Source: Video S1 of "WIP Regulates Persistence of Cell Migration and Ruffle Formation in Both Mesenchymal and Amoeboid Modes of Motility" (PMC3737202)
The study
The authors compare cells from normal mice and from mice lacking WIP, a protein that binds actin and WASP-family proteins, and test what WIP does in the movement of B lymphocytes and fibroblasts.

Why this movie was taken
It is part of the B cell experiments. Naïve B cells from mouse spleen, normal (WIP+/+, CFSE dye, green) and WIP-deficient (WIP−/−, SNARF-1 dye, red), were mixed 1:1 and placed on a flat artificial lipid bilayer containing the adhesion molecule ICAM-1 and coated evenly with the chemokine CXCL13, so there is no gradient. The dyes only identify the genotype. Left panel: DIC, showing cell shape. Middle: fluorescence. Right: IRM, used to follow cell contact with the bilayer, displayed on a blue-green background. Coloured dots and trailing lines are added tracks of migrating, IRM-positive cells. The methods give one image set every 30 s for 20 min; the file has 35 frames, so the exact span is unsure. Playback is 6 frames per second. 40× objective; no scale bar or clock visible.

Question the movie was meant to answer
How do B cells with and without WIP compare in shape, contact with the substrate and movement on this surface?

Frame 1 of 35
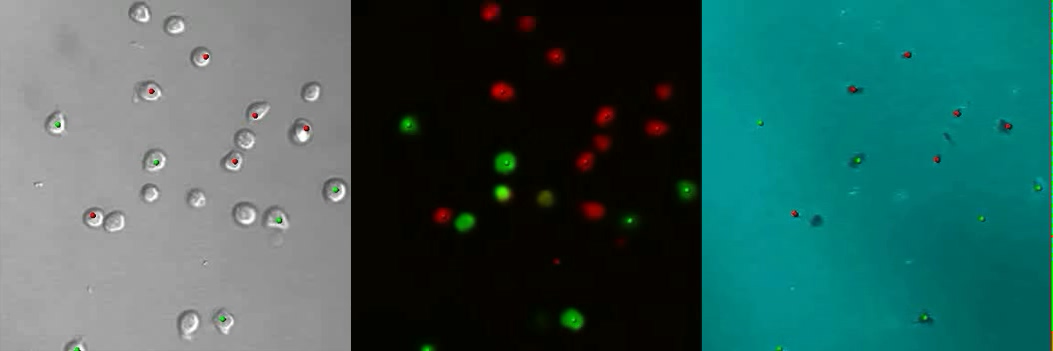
These are naïve splenic B cells on a surface that mimics two cues of the lymphoid follicle. CXCL13, acting through CXCR5, is known to promote actin assembly and to activate the integrin LFA-1, which grips ICAM-1 in the bilayer. A crawling lymphocyte must push out an actin-rich front, hold on there, and contract and release its rear. Because the chemokine is uniform, it can stimulate polarity and motility but gives no direction to follow. WIP stabilises WASP and helps couple it to Arp2/3-driven actin branching, so its loss could impair protrusion, adhesion or the maintenance of a front. Mixing the genotypes exposes both to the same surface.

Both populations have already settled and are unevenly engaged. Several cells remain round, while some of each genotype are tapered or irregular, suggesting early polarisation. In IRM, where closely apposed membrane looks dark, only some cells show compact contact patches. These occur beneath both WIP+/+ and WIP−/− cells, so WIP is not strictly required for initial attachment. About six cells of each genotype are marked for tracking, but without trails there is no evidence yet about speed or persistence. A few cells carry weak or mixed dye signal, leaving their genotype uncertain.

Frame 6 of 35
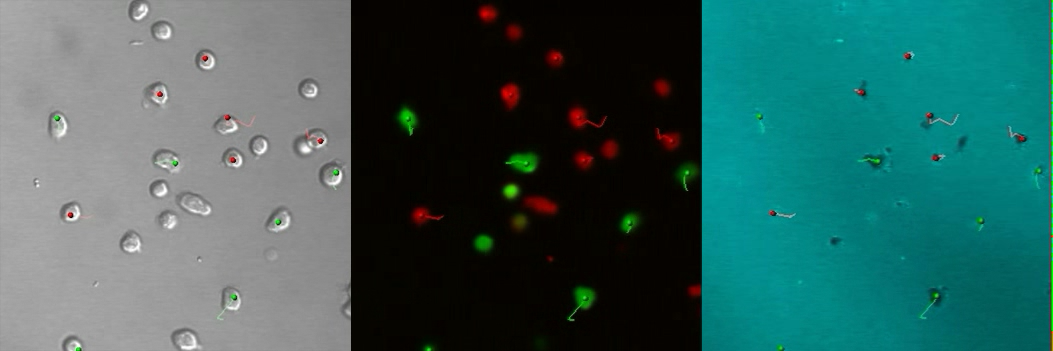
Crawling has begun in both genotypes, so B cells without WIP can still turn chemokine and integrin signals into movement. One WIP+/+ cell near the centre stays round at first, then pushes out several lobes, and then resolves into a single elongated shape moving away from a trailing end. Its IRM contact spreads as it does so, probably because competing actin-rich protrusions gave way to one front gripping ICAM-1. The lower tracked WIP+/+ cell also moves off over a broad contact.

Among WIP−/− cells, one travels more than a cell diameter and turns sharply, and the leftmost moves off about one diameter with scarcely any dark contact visible, while two or three barely shift. An untracked WIP−/− cell is long and displaced far, but its contact is transient, so drift may contribute. Contact is also unstable with WIP: an untracked WIP+/+ cell rounds up as its patch shrinks. The larger WIP+/+ contacts are suggestive, but speed does not yet separate the genotypes.

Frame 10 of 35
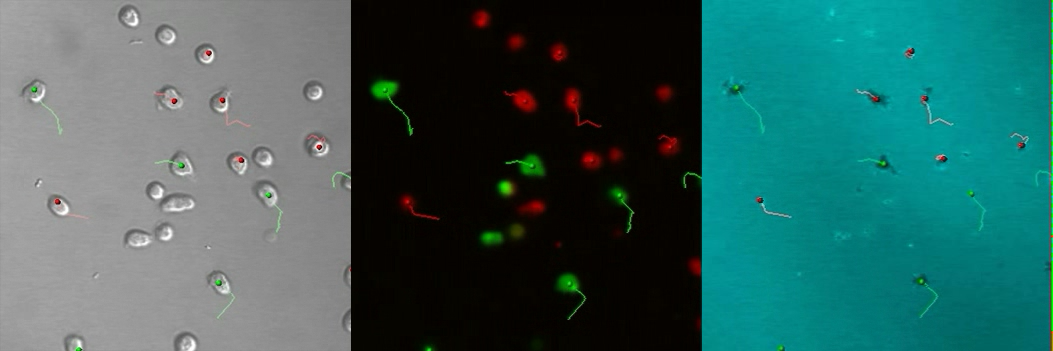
Cells of both genotypes keep reorganising their fronts, but persistence begins to differ. Three WIP+/+ cells cover about a cell diameter along smooth or gently bending paths, consistent with one actin-rich front being renewed in place. The leftmost gains a broad, spiky contact as it advances, while another elongates and moves with barely any dark contact. The central WIP+/+ cell, by contrast, nearly stalls on a wide, lobed contact. Close apposition therefore does not predict speed, probably because progress also requires rear release and a dominant front.

The sharply turning WIP−/− cell makes one quick step and then hesitates as its contact swings from one side to the other, as if a new front kept replacing the old one. The uppermost extends a contact briefly, loses it and goes nowhere. Yet another WIP−/− cell elongates over a growing contact and advances, and one more crawls steadily, weakening the earlier hint that large contacts mark WIP+/+ cells. With so few cells, the difference remains tentative.

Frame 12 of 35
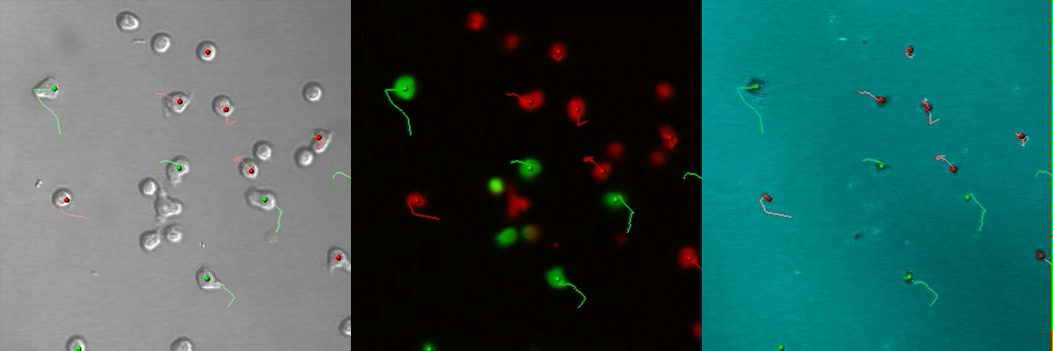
Cells of both genotypes are now replacing their fronts, so abrupt turning is not a special trait of WIP−/− cells. The leftmost WIP+/+ cell, which had been advancing smoothly, veers through a sharp angle and steps quickly along its new course, its spiky contact moving with it. This weakens the earlier hint of greater WIP+/+ persistence. Without a gradient, a chance burst of actin on another flank could probably take over as the front. The lowest clearly mobile WIP+/+ cell bends more gently, drawing out a tapered rear.

Two WIP−/− cells reverse. One loses the contact ahead of it and backtracks, while the other rounds up as its small patch swings to the opposite side. A third leaves its resting place and steps more than half a cell diameter, then rounds again, so the crawling cycle can start without WIP. Its contact seems to run ahead of the DIC outline, but its fluorescent body already lies over that contact; the panels are not exposed at the same instant, so the order of gripping and following cannot be read. The uppermost WIP−/− cell still stalls, but so does the central WIP+/+ cell, whose lobed contact has shrunk.

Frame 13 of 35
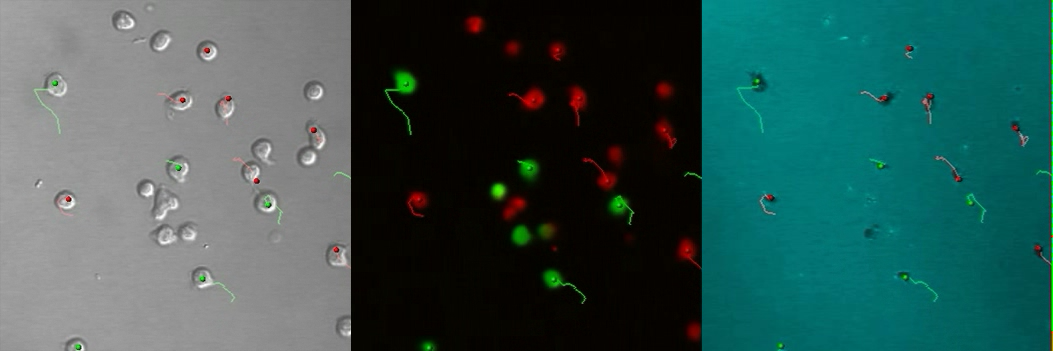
WIP−/− cells take the larger share of the movement in this interval, so B cells without WIP can still renew a front and step forward. The cell beside the central-right WIP+/+ cell advances about half a cell diameter; its DIC outline trails, but its fluorescent body already sits over the new contact, so this is probably one forward step caught at different instants and not adhesion placed ahead of a waiting body. Another reverses again and lengthens back along its track, probably as a new actin-rich front displaces the old one. The two rightmost tracked WIP−/− cells also step forward.

WIP+/+ cells mostly pause: the leftmost rounds up over a compacted contact after its fast step, the central one stays stalled, and the one to its right backs up slightly. Only the lowest clearly mobile WIP+/+ cell keeps its course. These steps are brief, so they probably reflect stop-and-go crawling more than a genotype difference. Trails retain only recent positions, so the leftmost WIP−/− cell's shorter trail does not mean retreat; it has nearly stopped.

An untracked WIP+/+ cell and its mixed-dye neighbour shift together as a contact patch appears beneath the former; drift could contribute.

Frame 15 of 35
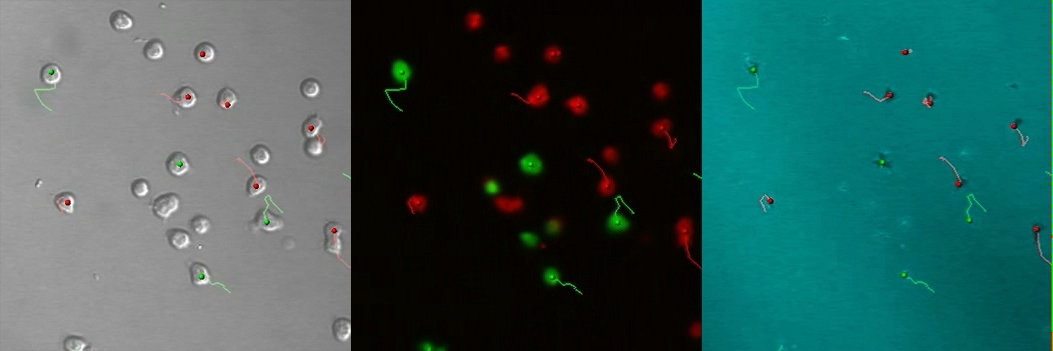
WIP−/− cells carry on stepping, but at different paces. The cell next to the central-right WIP+/+ cell slows and settles into a rounded body centred on its contact, and the upper one near the right edge rounds and then tapers again with little net travel, its contact broadening. This fits a crawling step followed by a pause, although the order of front grip and rear contraction is not resolved. The lower WIP−/− cell at that edge travels nearly a cell diameter, stretching forward and then carrying its contact to the new position with the body still elongated, so rapid, directed protrusion is possible without WIP. By contrast, the WIP−/− cell that had just reversed doubles back again.

WIP+/+ cells switch too. The central-right one reverses, moving nearly as far and broadening with little close apposition; the leftmost keeps a little of its new course as its contact almost vanishes; and the stalled central one regains a spiky contact, probably renewed probing.

The untracked WIP+/+ cell loses its patch, dims out of focus and still shifts with its mixed-dye neighbour, making detachment and drift more likely than crawling.

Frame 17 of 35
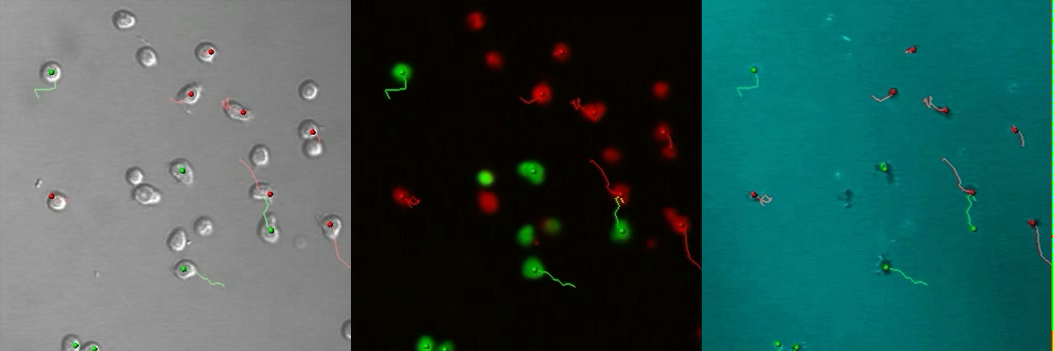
Cells of both genotypes now resolve unstable probing into clearer polarity. The WIP−/− cell with the tightly folded track leaves the spot where it had been doubling back: it elongates away with its contact kept toward the front, so one front can persist for at least a few frames without WIP. The WIP−/− cell beside the central-right WIP+/+ cell turns, stretches and steps on, while the fast one near the edge slows and then pushes a new lobe forward.

The stalled central WIP+/+ cell extends a long contact lobe and lengthens along it with little net travel, suggesting that it grips with a new protrusion but does not yet release its rear. The lowest clearly mobile WIP+/+ cell shows the opposite order, elongating and advancing with little close contact and then rounding over a broad dark patch. Its central-right counterpart narrows and advances with almost none.

An untracked WIP−/− cell gains a diffuse contact too, but its round neighbour, which carries both dyes and cannot be assigned a genotype, shifts the same way, so drift may contribute.

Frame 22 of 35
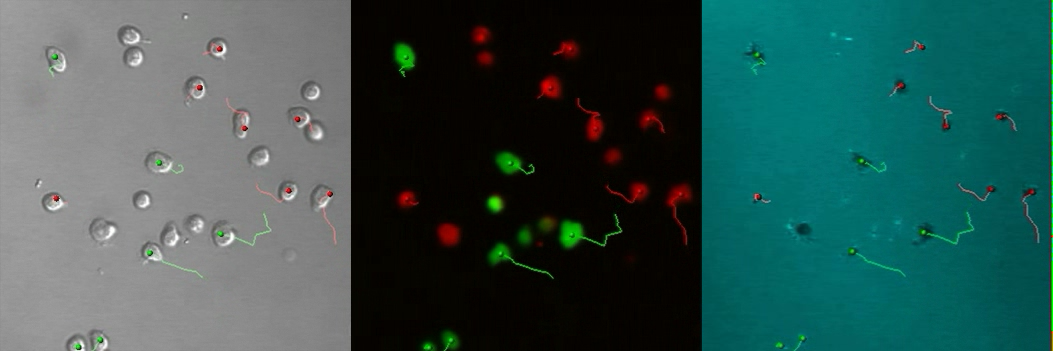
Cells of both genotypes now turn probing into real displacement. The central WIP+/+ cell ends its long stall: it loops slightly on the spot, then elongates and steps away, its spiky contact following. Probably one protrusion finally became the dominant front and the rear let go. The central-right WIP+/+ cell turns sharply and dims while it moves with little close contact, then spreads over a broad, lobed patch, which fits partial lift-off and re-adhesion. The lowest clearly mobile WIP+/+ cell keeps nearly the same course as its patch shrinks, the steadiest persistence here.

An untracked WIP−/− cell travels about two diameters, stretching sideways as its patch repeatedly spreads, compacts and splits. Its round mixed-dye neighbour drifts a different way, which makes shared drift unlikely; this is probably crawling. Among tracked WIP−/− cells, the one that had folded its track holds its front briefly, then bends abruptly and elongates along the new course. The lower right-edge cell runs more than a diameter almost straight and then veers, while the uppermost and leftmost barely progress, so WIP loss leaves motility possible but uneven.

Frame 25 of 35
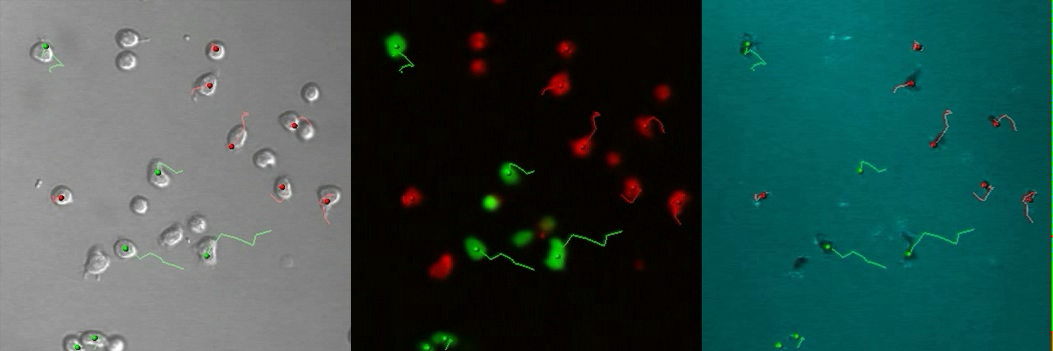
Fronts keep winning and losing in both genotypes, and persistence appears in one WIP−/− cell that had lacked it. The former end-switcher holds its new heading for about a cell diameter, elongating first over a small contact and then spreading that contact into a longer patch. Another WIP−/− cell below the stalled, rounded uppermost one draws out over a widening contact as it advances. The two tracked WIP−/− cells lower on the right lose ground instead, with small backward turns.

The central WIP+/+ cell does not keep the dominant front I inferred earlier: its spiky contact shrinks, a lobe extends roughly sideways to its path, and it shortens with little close contact. Its central-right counterpart bends, rounds briefly, then stretches as its contact spreads along the new direction. The lowest WIP+/+ cell zigzags but progresses, its contact enlarging again.

The untracked WIP−/− cell also keeps travelling while its contact splits and reforms, probably as separate protrusions compete. Front stability still overlaps between genotypes.

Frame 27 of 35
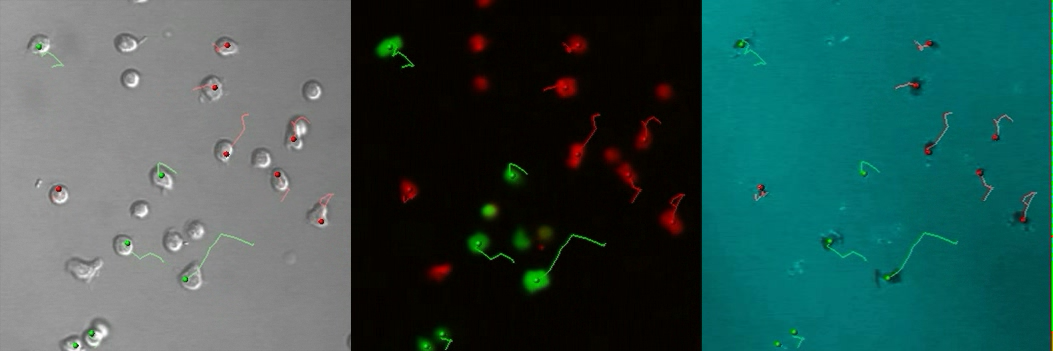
Persistence has shifted between individual cells, not toward one genotype. The two lower-right tracked WIP−/− cells continue along their new headings, so their backward turns were the start of reorientation. The one nearest the edge covers almost a cell diameter, elongating as it goes and ending over a broad contact. The uppermost WIP−/− cell ends its stall with one step of about half a diameter: its fluorescent body stretches to the new place first, and a dark contact appears beneath it one frame later, so here close apposition follows the move, probably as the newly placed front settles onto ICAM-1.

The untracked WIP−/− cell loses its dark contact altogether while it stays long and lobed, and it now hardly travels, suggesting that its membrane lifts and loses traction without its polarised shape collapsing.

Among WIP+/+ cells, the central-right one moves steadily and extends a spiky contact ahead. The lowest mobile one, until now the steadiest, stalls as its forward contact lobe withdraws and contact spreads toward its former rear, probably a competing protrusion. The central one barely moves.

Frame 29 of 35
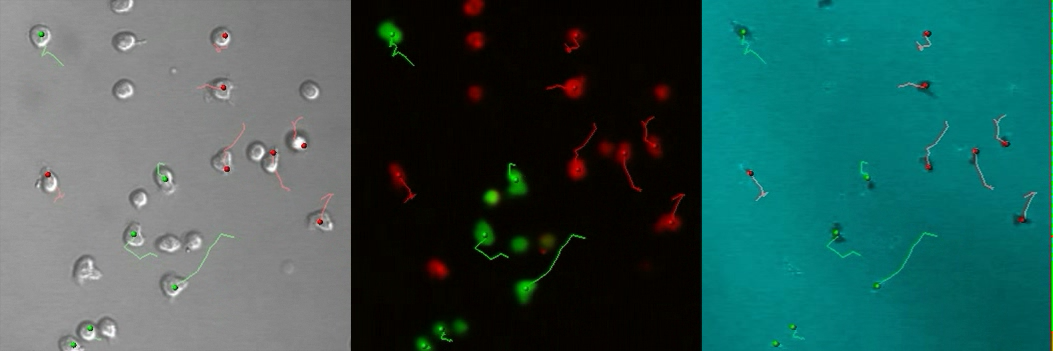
Fronts are being reset in both genotypes, and one long-stalled WIP−/− cell now finds one. The leftmost WIP−/− cell leaves its folded track on a nearly straight path of about a cell diameter, elongating as it goes with hardly any dark contact visible beneath it, so directed travel without WIP does not need a broad close contact. The WIP−/− cell beside its round neighbour keeps its heading too. Others lose theirs: the uppermost rounds up as its patch becomes compact, and the right-edge cell stretches, then shortens as its contact shrinks.

The WIP+/+ cell that had just stalled turns back and lengthens along a new course, supporting the idea that a competing protrusion took over. The central WIP+/+ cell elongates toward a new dark patch at one end, probably a renewed front. The long-tracked WIP+/+ cell advances, then slows as its spiky contact nearly disappears.

The untracked WIP−/− cell, still without dark contact, shortens but keeps a lobe and stays in place, so it goes on changing shape without gaining ground.

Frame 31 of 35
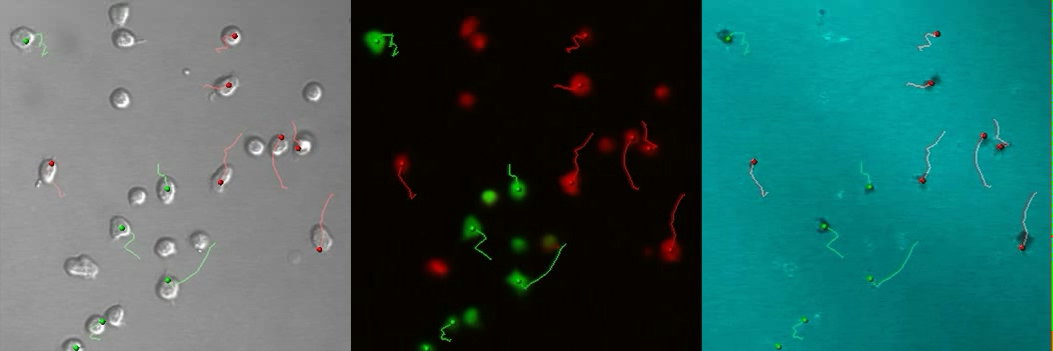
Several fronts now mature into steady crawling while others are reset, again in both genotypes. The lower of the two rightmost tracked WIP−/− cells travels more than a cell diameter on an almost straight path while its contact more than doubles in area, so fast, persistent gripping does not require WIP. The cell beside its round neighbour follows a smooth curve over a small patch. By contrast, the second-highest tracked WIP−/− cell swings its contact to another flank and lengthens along that axis with little travel, and the upper right-hand one stretches, then rounds and steps back, probably a front that failed to hold.

The central WIP+/+ cell moves over the patch that had appeared ahead of it, supporting a renewed front. The leftmost turns sharply and spreads over its contact, while the long-tracked one rounds and hooks back with almost no close apposition.

The untracked WIP−/− cell elongates again without dark contact and still gains no ground, so shape change can continue without close adhesion but is not turned into travel.

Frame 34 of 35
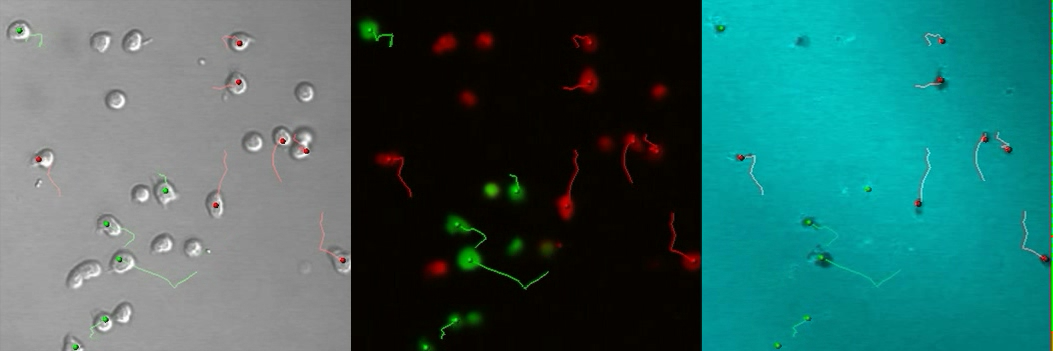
Cells of both genotypes turn newly chosen fronts into travel, while others lose theirs. The long-tracked WIP+/+ cell moves about two cell diameters along a nearly straight path, the longest run so far. It elongates over very little close contact, then rounds over a broad, lobed patch, so the hook I described earlier was the start of a new heading. The central WIP+/+ cell loses almost all its dark contact and stays in place.

The lower right-edge WIP−/− cell, recently so straight, veers sharply as its contact stretches along the new course. The leftmost WIP−/− cell does the same over scarcely any dark contact, probably as a new actin-rich flank takes over. The WIP−/− cell near the central WIP+/+ cell keeps its heading for about a diameter, but the one beside its round neighbour stops.

An untracked WIP−/− cell separates from its neighbour as a diffuse patch grows and travels beneath it, suggesting crawling. Without WIP, crawling clearly persists; these few cells cannot settle whether it is less efficient.

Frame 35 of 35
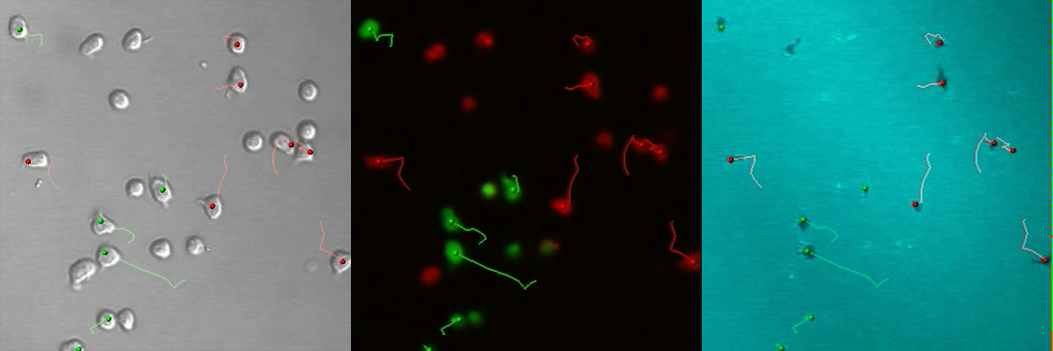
Cells of both genotypes are still extending, replacing and following fronts as the movie ends. The long-tracked WIP+/+ cell advances most of a cell diameter on its straight heading while its broad, lobed contact shrinks to a compact patch that moves with it, which suggests that part of the grip is released as the cell pulls forward. The leftmost WIP−/− cell holds its new course with almost no dark contact and stays drawn out. The WIP−/− cell that had stopped beside its round neighbour turns sharply and steps off, so that was a pause. An untracked WIP−/− cell lengthens with its diffuse contact, supporting crawling.

The central WIP+/+ cell extends a lobe with almost no dark contact and gains no ground, suggesting protrusion without effective grip. The WIP−/− cell nearest it ends its straight run, broadening sideways, probably as a new flank competes.

WIP is therefore not essential for polarity, adhesion or crawling here; whether it improves speed or persistence needs measurement across many more cells.

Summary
B cells crawl here by extending an actin-rich front, gripping ICAM-1 through LFA-1 and retracting the rear. Uniform CXCL13 stimulates them without giving direction. The steps at the front and rear are inferred from shape and IRM contact; actin and LFA-1 were not imaged. Times assume 30 s per frame.

At the start, both genotypes had settled, and some cells of each had close contacts. Both were crawling by about 2.5 min (frame 6). By 5.5–7 min (frames 12–15), cells of both genotypes were turning or reversing, and several WIP−/− cells made short steps between pauses. At 8–10.5 min (frames 17–22), the central WIP+/+ cell probed in place, then moved away, while one WIP−/− cell left its folded track. From 12 to 17 min (frames 25–35), fronts kept forming and failing in both. Individual cells alternated straight runs, pauses and sharp turns, so neither genotype settled into one mode.

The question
The movie answers this partly. Cells of both genotypes polarise, form dark IRM contacts and crawl, so WIP is not essential for any of these (frames 12, 22, 31). The largest contacts tend to be WIP+/+: each of the four WIP+/+ cells tracked throughout at some point spreads over a wider patch than any tracked WIP−/− cell except two nearly as large. Contacts of both genotypes come and go, so the ranges overlap. Straight runs occur in both: WIP−/− in frame 31, WIP+/+ in frame 34.

Over ten-frame windows, these WIP+/+ cells move on average about two cell diameters and seven WIP−/− cells about 1.4, and the two longest net paths are WIP+/+. The individual values overlap widely, so this is only a hint. It agrees with other work, in which B cells whose WIP cannot bind actin move more slowly in lymph nodes (PMC6077251). More WIP−/− than WIP+/+ cells remain untracked, often round with little close contact (frames 22, 35), which hints at less engagement, but tracked cells were chosen because they had contact. Speed, persistence and responding fraction need pooled measurements.

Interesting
Some cells travel with very little close contact: WIP+/+ cells in frames 17 and 34, and the leftmost WIP−/− cell from frame 27, with hardly any dark patch. A small or loose grip may suffice, and large contacts may slow rear release. I am moderately sure, although IRM misses looser adhesion, a track marker can hide a small patch, and drift may add movement. LFA-1 blockade, ICAM-1 titration and TIRF imaging of LFA-1 would test this.

In several WIP−/− cells the contact seems to lead the DIC body (frames 11, 13, 30), but the fluorescent body is already over or beyond it. The panels appear to be exposed in sequence, with the WIP−/− dye last, so whether WIP loss changes the order of grip and body movement cannot be read here. Simultaneous DIC and IRM with the dyes swapped would tell. What builds the front without WIP is a guess; N-WASP, whose stability does not depend on WIP alone (PMC3397550), or formins might. Arp2/3 or formin inhibitors would test it.

One untracked WIP−/− cell travels over a spreading, splitting contact (frames 17–25), loses it around frame 27, and then shortens and elongates almost on the spot until about frame 32. Shape dynamics may continue without close adhesion while traction is lost. I am only moderately sure, from one cell. Comparing bilayers with and without ICAM-1, keeping CXCL13, would show whether this recurs in each genotype.

